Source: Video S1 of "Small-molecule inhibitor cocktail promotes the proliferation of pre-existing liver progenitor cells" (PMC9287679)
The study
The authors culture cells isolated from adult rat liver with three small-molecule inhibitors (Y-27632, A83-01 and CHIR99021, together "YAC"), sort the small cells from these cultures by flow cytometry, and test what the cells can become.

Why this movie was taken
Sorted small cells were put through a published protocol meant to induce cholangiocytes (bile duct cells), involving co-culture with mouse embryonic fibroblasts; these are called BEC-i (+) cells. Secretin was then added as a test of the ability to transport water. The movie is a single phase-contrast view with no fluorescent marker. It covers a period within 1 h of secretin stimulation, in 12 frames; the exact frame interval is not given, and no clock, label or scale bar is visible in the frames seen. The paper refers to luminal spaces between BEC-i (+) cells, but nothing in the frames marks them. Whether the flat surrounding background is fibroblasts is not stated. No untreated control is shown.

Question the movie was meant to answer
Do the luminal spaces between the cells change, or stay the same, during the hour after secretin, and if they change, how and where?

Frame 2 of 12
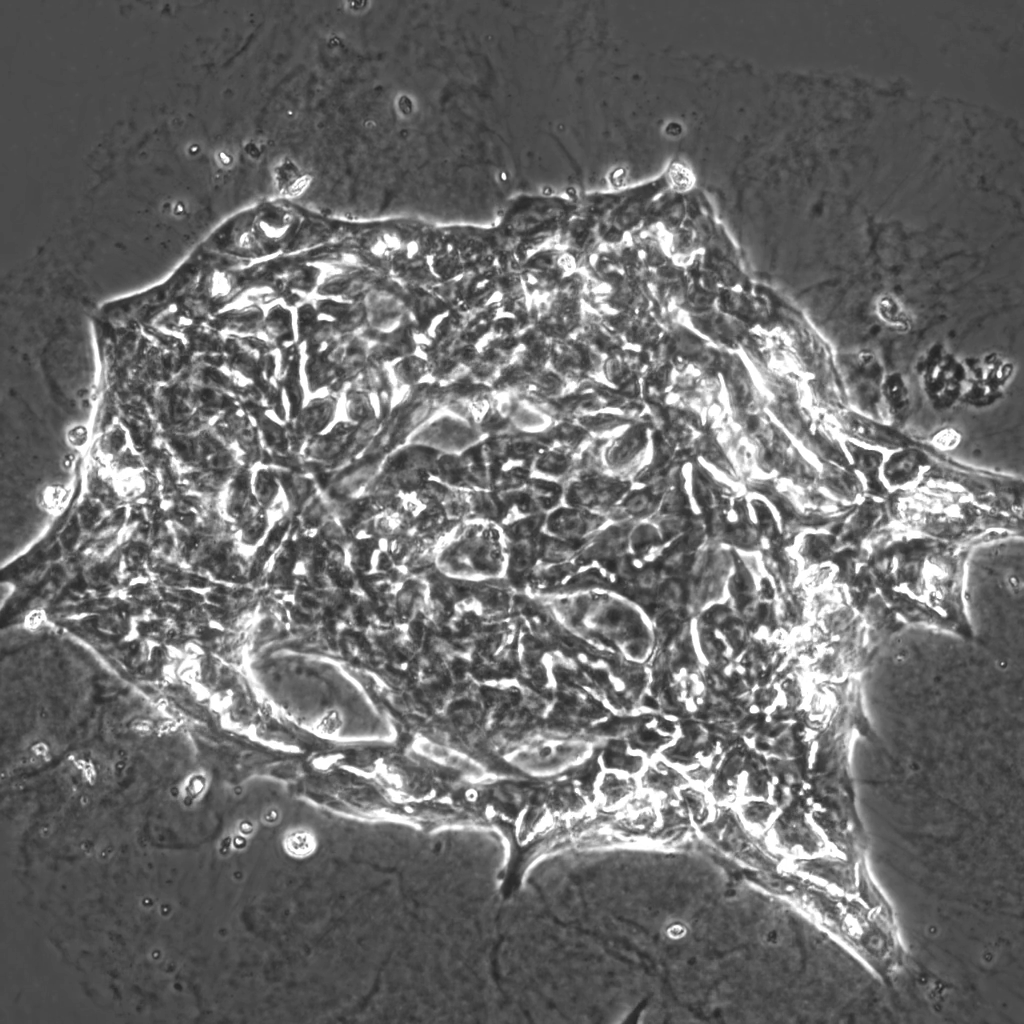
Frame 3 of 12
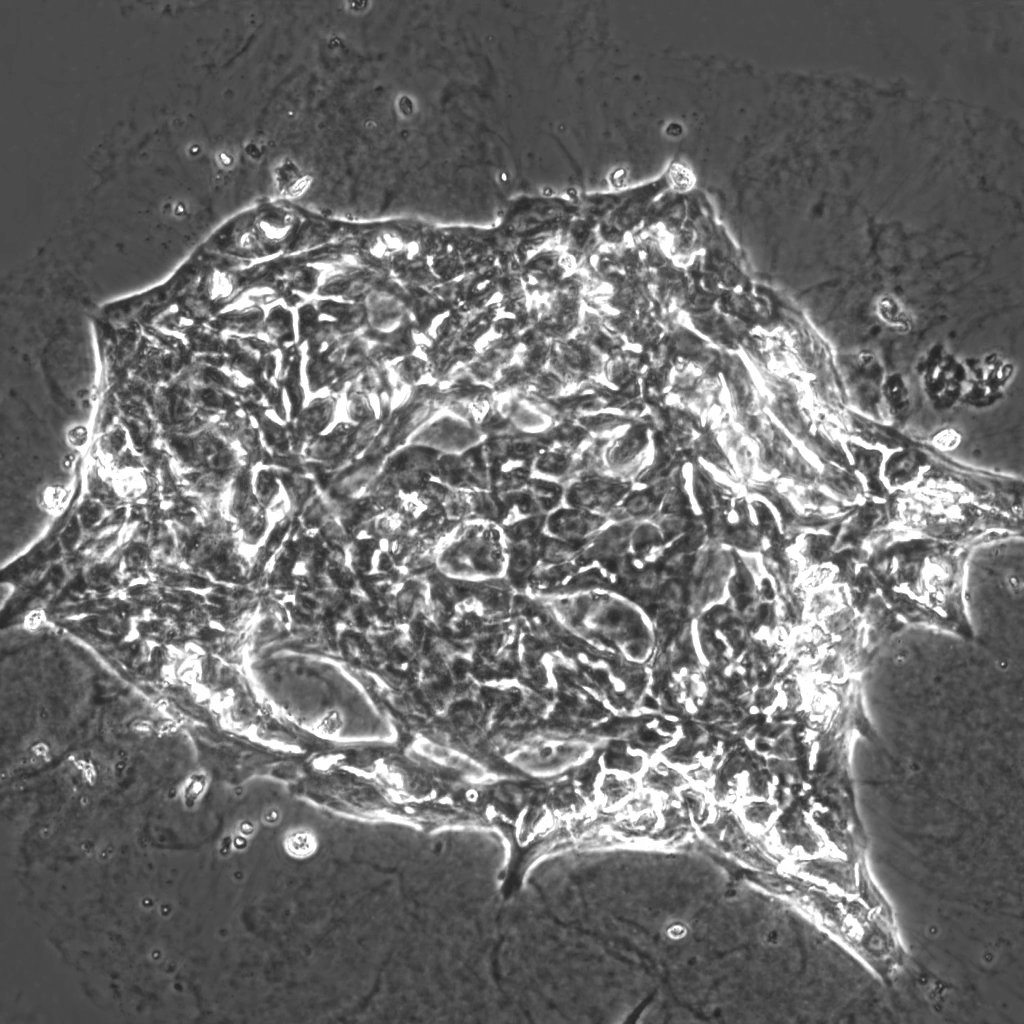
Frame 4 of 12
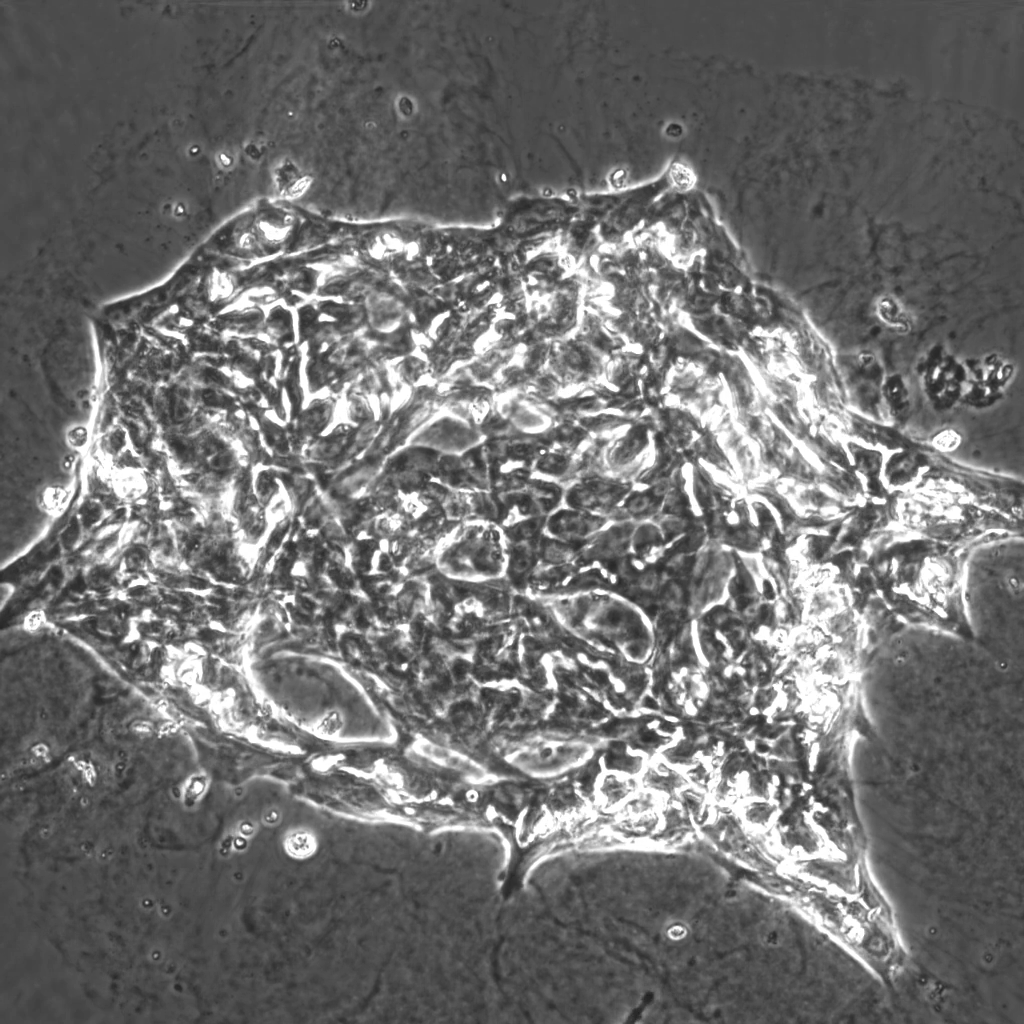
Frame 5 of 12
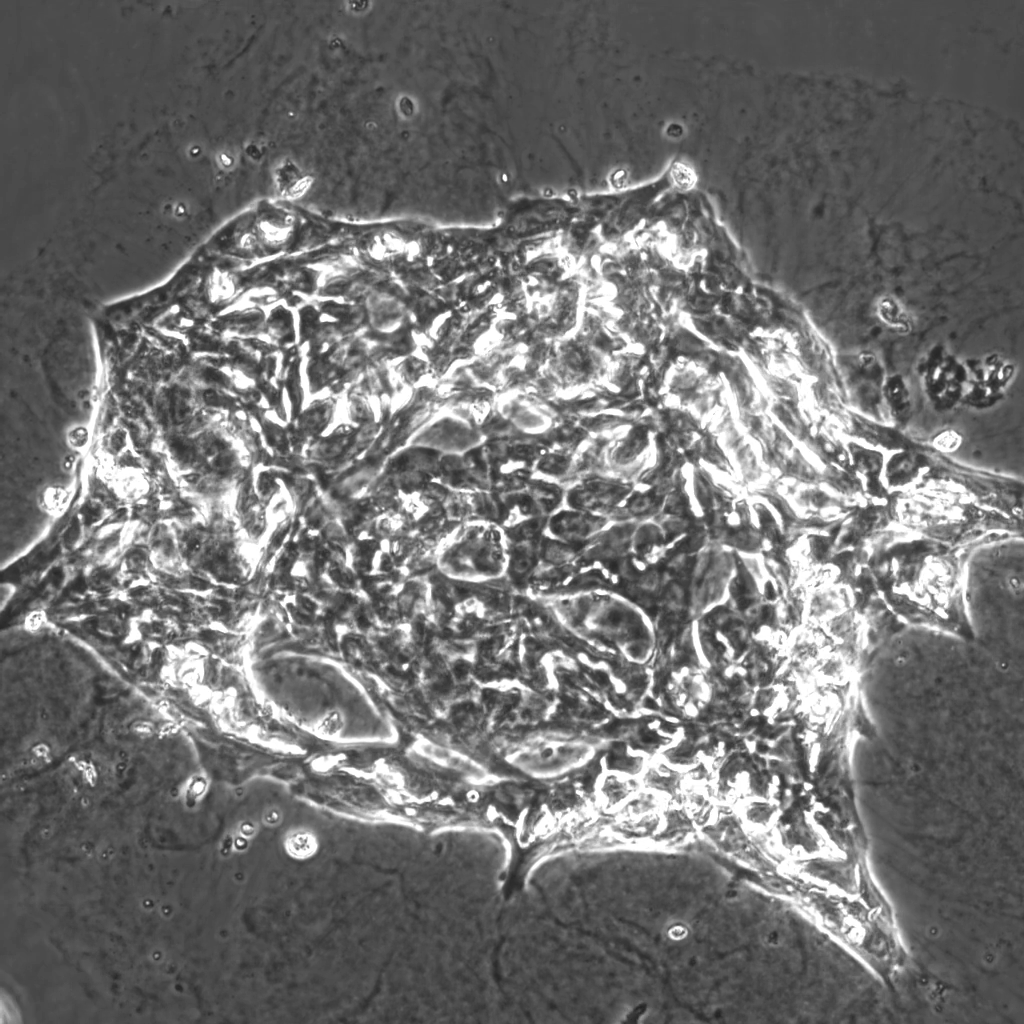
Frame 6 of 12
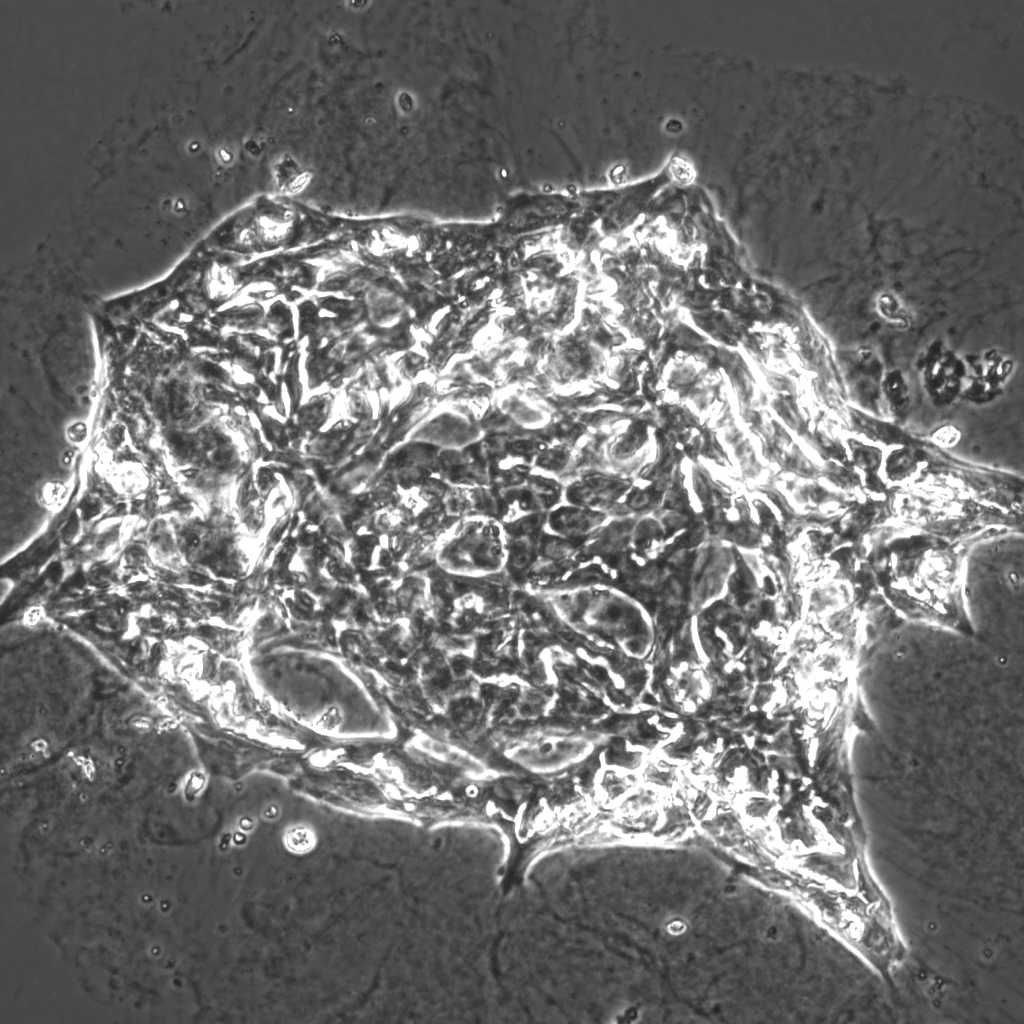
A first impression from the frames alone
A strand of elongated cells separates a strongly changing belt from a nearly unchanged central domain. Seen: clefts above the angular pair fill out into nearly continuous bright bands. A few cell widths away, the cells around the central space keep dark bodies, thin borders and almost the same layout to the end. The step follows a line of elongated cells and does not grade off smoothly with distance from the margin. Inference: the island may contain two compartments that differ in fate, polarity, sealing or tension, so its average response would hide a split into responders and non-responders. The quiet cells look polygonal with thin bright borders, so they might be less converted, hepatocyte-like cells. Morphology alone cannot show this. The strand itself could be feeder or stromal cells acting as a barrier.

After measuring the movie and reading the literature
Quiet patch inside one secretin-treated liver cell island
In the one filmed island, most of the tissue fills with bright widened gaps in the hour after secretin, but one enclosed patch covering about an eighth of the interior stays almost unchanged, and there is no untreated control to show that secretin is the cause.

What cannot be tested comes first. There is one island, no other movie and no vehicle control, so secretin as the cause is open; nothing was stained in this island, so fate is open; brightness in phase contrast is not volume.

Rat liver progenitor cells pushed towards bile-duct fate were given secretin, and the authors report that the spaces between the cells enlarged. The first reader saw a central area that hardly takes part, edged by elongated cells.

The quiet area is real in this island. After correcting stage jumps against a steady background, one patch, 13% of the interior, goes from 122 to 125 while its neighbours rise by 50-61 grey levels. It was picked for being quiet, so I tested it otherwise: chosen on the early frames, it changes by 3.9 later, against 17.1 in the remaining interior; chosen late, it had changed by 0.8 against 19.7 early. Only 1 of 500 surrogate maps held so large a patch. Change does not follow distance from the margin. Yet quiet tissue is not unique to the patch: 38 of 259 other tiles change by under 10.

The strand is only partly its border. Four of six arcs show a clear step, one a halved one, one the reverse. The left two thirds beat all 3,000 random placements, but the curve was drawn after seeing the result. The lower-left edge is about as steep, with no evident strand by eye. The strand is not shown to be a barrier. The edge itself is a ramp about a cell wide that creeps slightly.

Two clean compartments are not supported: change has one broad peak, and starting appearance barely predicts it. A patchy response fits better, from uneven fate or from lumens that are unsealed, unconnected or held. The source gives a reason to suspect fate: in uninduced clusters hepatocyte-like cells arise first in the centre, and duct markers in induced cultures are highest around tubes. But related cysts mix the two types at random, which speaks against neat domains.

The cells were washed and moved to HBSS with secretin, so medium change or loss of the Rho-kinase inhibitor may contribute. Constant area and small landmark motion argue against gross contraction only.

Figure 3J already shows the dark centre without comment. This is a new case of a known kind: uneven differentiation or uneven lumen filling. The decisive test is vehicle against secretin, then CK19, HNF4A, CFTR and ZO-1 in the same filmed island.

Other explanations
1. Response to the assay, not to secretin (about 25%): three PBS washes, then HBSS with secretin. Loss of YAC, with its Rho-kinase inhibitor, could round cells and open clefts. For: no vehicle control. Against gross contraction only: island area constant within about 1%, landmarks move 0-3 px. The split in response would remain.

2. Height, layering or focus (about 15%): a multilayered belt rises and brightens by phase halo beside a flat patch. For: blurred dark areas with bright rims late on. Against global defocus: patch, openings and background stable; fine texture in the belt 11.3 to 12.7. Overlaps with lifting by fluid.

3. A delayed wave (about 7%): sides start at different times, and the edge itself creeps to 18%. Against: inside the edge 1%, while neighbours are near plateau.

4. Drift, lamp, scaling, saturation (about 3%): background stable and images registered; the patch starts at nearly the same brightness.

Separate question, strand at the edge by chance (about 40%): curve drawn post hoc; contrasts up to 49 exist elsewhere.

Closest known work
Nearest is the source itself, PMC9287679 (opened): same colony, same assay, enlargement reported; centre-first hepatocyte-like differentiation reported separately in uninduced clusters. New here is only that, in 1 island, the opening spares a contiguous patch with a nearly still edge.

PMC6745155 (opened, passages): single cysts from rat chemically induced progenitors contain Alb-high and Ck19-high cells; 21 cysts stained, distribution random, some mostly one type. Same: mixed fates. Differs: 3D, stained, no secretin passage found; random mixing speaks against neat domains.
PMC10475568 (opened, passages): human ducts on MEFs and Matrigel; heterogeneous induction; rhodamine test, no secretin passage found.
PMC10690596 (opened, passages): fluid-filled epithelial domes beside flat monolayer; nearest to the lifting reading; different cells.
PMC8185093 (opened, passages): canaliculi joined to duct tubes; no secretin passage found.
PMC5593902 (abstract opening only): large and small cholangiocytes differ in function.
Katsuda 2017 and Nishikawa 2013, cited by the source, were not opened.

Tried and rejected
Smooth gradient from the margin: rejected. Inward-travelling front: little support, slight creep at the edge. Two-peaked responder distribution: not found. Prediction from starting brightness, texture or clefts: weak. Whole-island contraction: area constant. Strand as full barrier: rejected, 4 of 6 arcs only, and a similar edge elsewhere. Automatic detection of openings: found part of one, dropped. Radial tracing: usable for two openings, failed or unreliable for four. Circular choice of patch: tested by early/late split and surrogates, survives.

